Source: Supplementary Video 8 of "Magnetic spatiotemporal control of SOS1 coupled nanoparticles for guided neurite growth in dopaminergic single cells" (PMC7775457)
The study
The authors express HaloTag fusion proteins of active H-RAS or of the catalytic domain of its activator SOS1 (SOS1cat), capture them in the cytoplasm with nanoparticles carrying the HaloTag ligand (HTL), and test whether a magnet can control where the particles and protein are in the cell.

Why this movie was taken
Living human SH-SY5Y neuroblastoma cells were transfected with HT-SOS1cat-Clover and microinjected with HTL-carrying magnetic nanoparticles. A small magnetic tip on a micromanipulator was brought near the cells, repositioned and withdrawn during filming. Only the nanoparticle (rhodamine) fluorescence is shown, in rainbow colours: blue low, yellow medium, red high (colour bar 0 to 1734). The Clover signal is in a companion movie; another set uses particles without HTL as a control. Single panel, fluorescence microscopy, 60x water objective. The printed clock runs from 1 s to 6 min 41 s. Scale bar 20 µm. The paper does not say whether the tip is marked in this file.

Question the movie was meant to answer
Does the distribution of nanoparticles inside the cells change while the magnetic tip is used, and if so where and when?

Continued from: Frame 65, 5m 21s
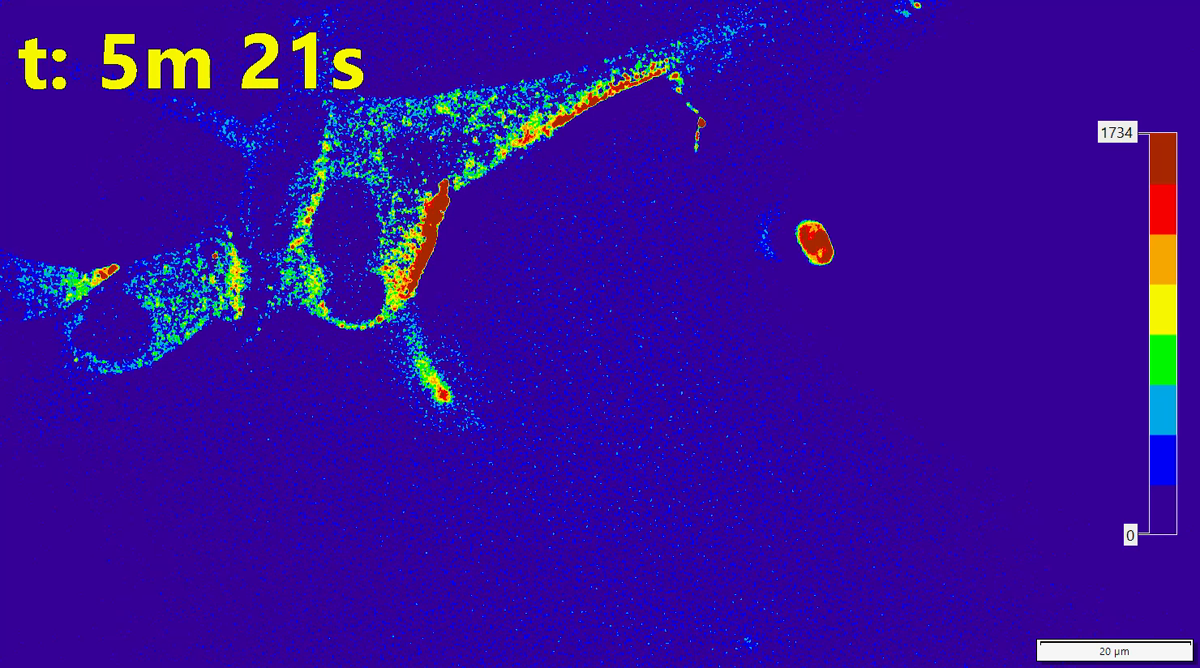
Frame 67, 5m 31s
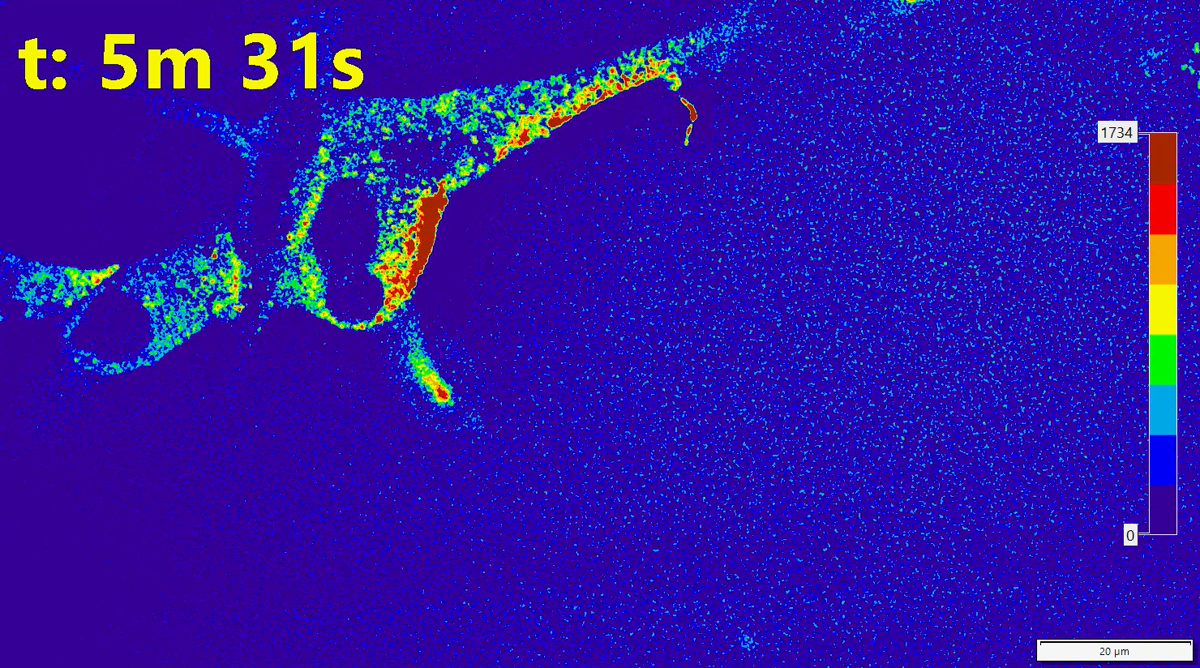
The nanoparticles begin to spread back as the magnetic pull drops, showing that the packed bands were held by force rather than fixed to the cortex. By 5 min 31 s the tip is gone, probably withdrawn, and haze refills its sector, supporting the shadow reading.

The brighter cell's flank keeps a dense core, but particles now extend roughly 2 µm inward, most clearly beside the lower void. The tapering cell's edge band breaks into beads, widens and loses about a third of its brightness. The dim cell beside the neighbour's nucleus loses most of its packed streak within 10 s, and the neighbour's ridge loosens, so returning haze cannot explain the change. Diffusion without an opposing pull is the likeliest cause, though focus may contribute. The lower process's end spot barely changes, perhaps because its narrow shaft slows escape.

The side branch, by contrast, shifts 1–2 µm back and curves as if slack. The magnet had therefore probably pulled the branch itself, so its earlier bead advance may partly have been stretching.

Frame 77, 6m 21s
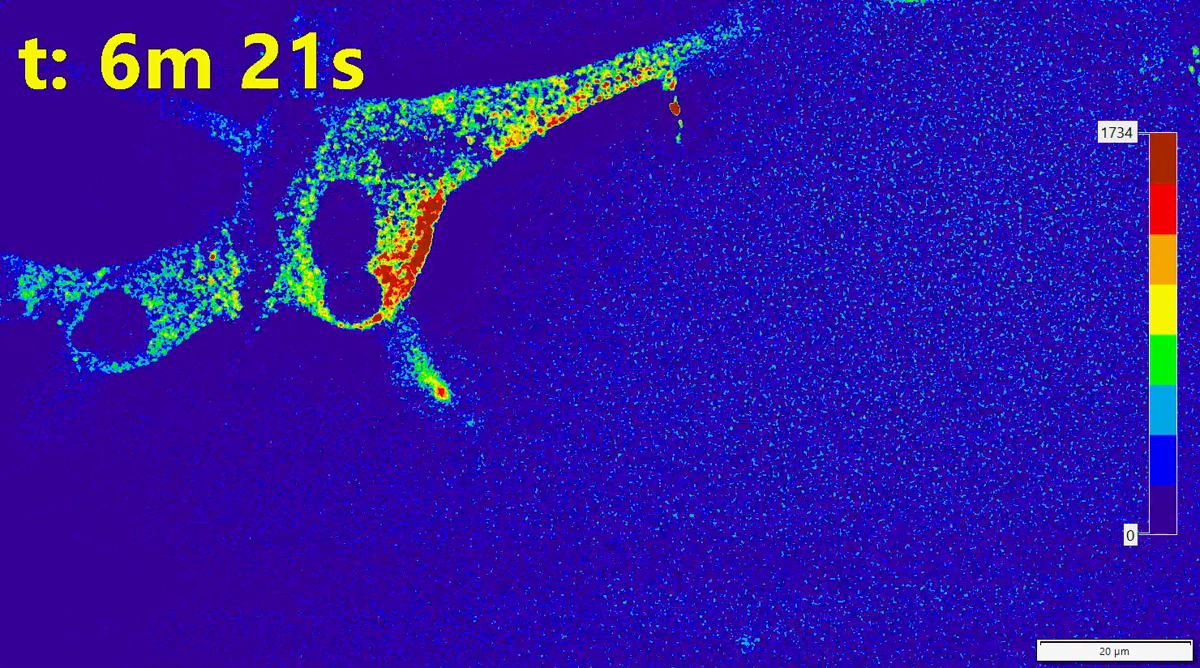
With no tip in view, the nanoparticles keep relaxing from the tip-facing membranes into the cytoplasm, so the polarity the magnet built is largely reversible. In the brighter cell, particles fill the 4–5 µm between flank and lower void by about 5 min 51 s; after that the dense core thins and breaks up more slowly. This fits diffusion down a gradient, probably slowed by crowding or particle clustering. The tapering cell's edge band likewise loosens across its width.

The neighbours recover sooner: the streak in the dim cell is gone by about 5 min 41 s, and the neighbour's ridge is back near its starting contrast by about 5 min 51 s, probably because these cells had less packed cargo. The brighter flank remains enriched, but it was already the richest region at 1 s, so complete evenness may not be its resting state.

The lower process's end spot now shrinks, consistent with slow escape, although focus or bleaching could contribute. The side branch swings back another 2 µm, a small part of it shared drift of the cells, and its elongated cargo rounds into one bead, supporting released tension.

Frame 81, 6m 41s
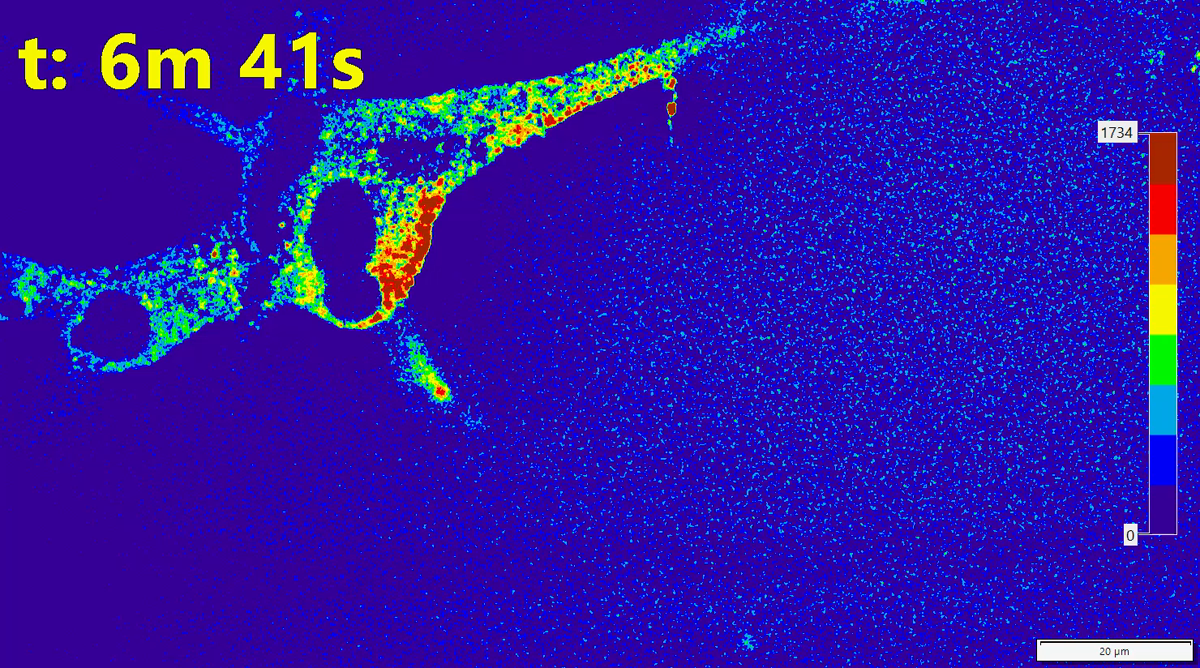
Diffusion continues to undo the magnetic bias, but slowly: about 70 s after the tip left, the brighter cell still holds a dense flank core. Its top-bin core changes only slightly, becoming more broken at its inner margin by 6 min 41 s as particles keep filling in beside the lower void, and they become a little denser on the opposite side of the nucleus. That fits gradual passage around the nucleus, although a small focus change could contribute. Along the tapering cell, the edge band breaks up further near the brighter cell and spreads inward. Crowding, clustering or weak cortical binding could slow the last particles; in HeLa cells, magnetic particles also took minutes to spread back after a tip was removed [PMC8471295].

The neighbour stays nearly even, and the lower process's end spot has stopped shrinking visibly, so escape from that narrow shaft is slow. The side branch has almost stopped swinging, as expected once tension is released.

The brighter cell's two voids look continuous here, but the lower one holds no Clover while the upper holds a little, so they are more likely a nucleus with a vacuole beside it than one indented nucleus.

Overall, the particles followed the magnet's direction and largely relaxed without it; SOS1cat's own movement is not shown here.

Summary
Magnetic nanoparticles in the cytoplasm of several neighbouring neuroblastoma cells moved under a balance between magnetic pull and diffusion, with each cell's membrane as the probable barrier. At 1 s they filled the cell bodies unevenly and were excluded from the nuclei. By 41 s they were gathering at the edges that would face the probable magnetic tip, which became visible by 51 s. With the tip about 55 µm away, the brighter cell's flank and the adjoining tapering cell built dense bands by 2 min 51 s, while the neighbour formed a smaller ridge.

When the tip jumped sideways (3 min 1–11 s), the flank band shifted toward its lower end, particles filled a lower process, and a dim cell behind the neighbour packed a streak into its tip-facing end. After the tip swept past (4 min 41 s to 5 min 21 s), the flank band concentrated higher again and the neighbour's ridge weakened. The tip was gone by 5 min 31 s. The bands then spread inward; the neighbour became nearly even, but the brighter flank and lower process remained enriched at 6 min 41 s.

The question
Yes, and for particle position the answer is clear. Particles accumulated along the brighter cell's flank, the tapering cell's edge and the neighbour's ridge (1 s versus 1 min 1 s and 2 min 51 s), shifted as the pull rotated (3 min 41 s, 5 min 21 s), and spread back after withdrawal (5 min 31 s to 6 min 41 s). Following direction and relaxing afterward argue against focus or drift alone. Reversal was partial within 70 s.

The movie only partly establishes the cause and strength: the tip is unlabelled, there is no non-magnetic control, and top-bin display hides further gains. In the companion control, particles without HTL also gather at tip-facing edges and spread back, so their movement does not depend on capturing the protein. This file cannot show whether SOS1cat moved or RAS was activated. The companion Clover movie shows a small Clover spot at the lower process's end at 4 min 30 s, where particles pack, which hints at shared movement.

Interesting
Each cell traps its own particles. The bands break where the brighter and tapering cells meet, and the streak beside the neighbour's nucleus (from about 1 min 41 s, gone by about 5 min 41 s) lies outside the neighbour's Clover outline, in a Clover-negative cell. Fairly sure. Test with a membrane dye and nuclear stain.

Loaded cargo may move a fine branch. The side branch's beads advanced as the tip neared, then swung back and slackened after withdrawal. Fairly sure that the branch moved, less sure of the force's route. Test with a membrane dye, repeated pulls and particle-free branches.

Release is slower where packing is densest. The neighbour evened out within about 20 s, while the brighter flank kept its core. Clustering, crowding or cortical binding could explain this, but so could its initial enrichment and larger load. In HeLa cells relaxation took about 3 min for magnetoferritin, and a value near 10 min is quoted for maghemite–silica particles [PMC8471295], so a 70 s record is probably too short. Low confidence in the mechanism. Test by varying dose and pull duration, recording for longer, and tracking single particles.

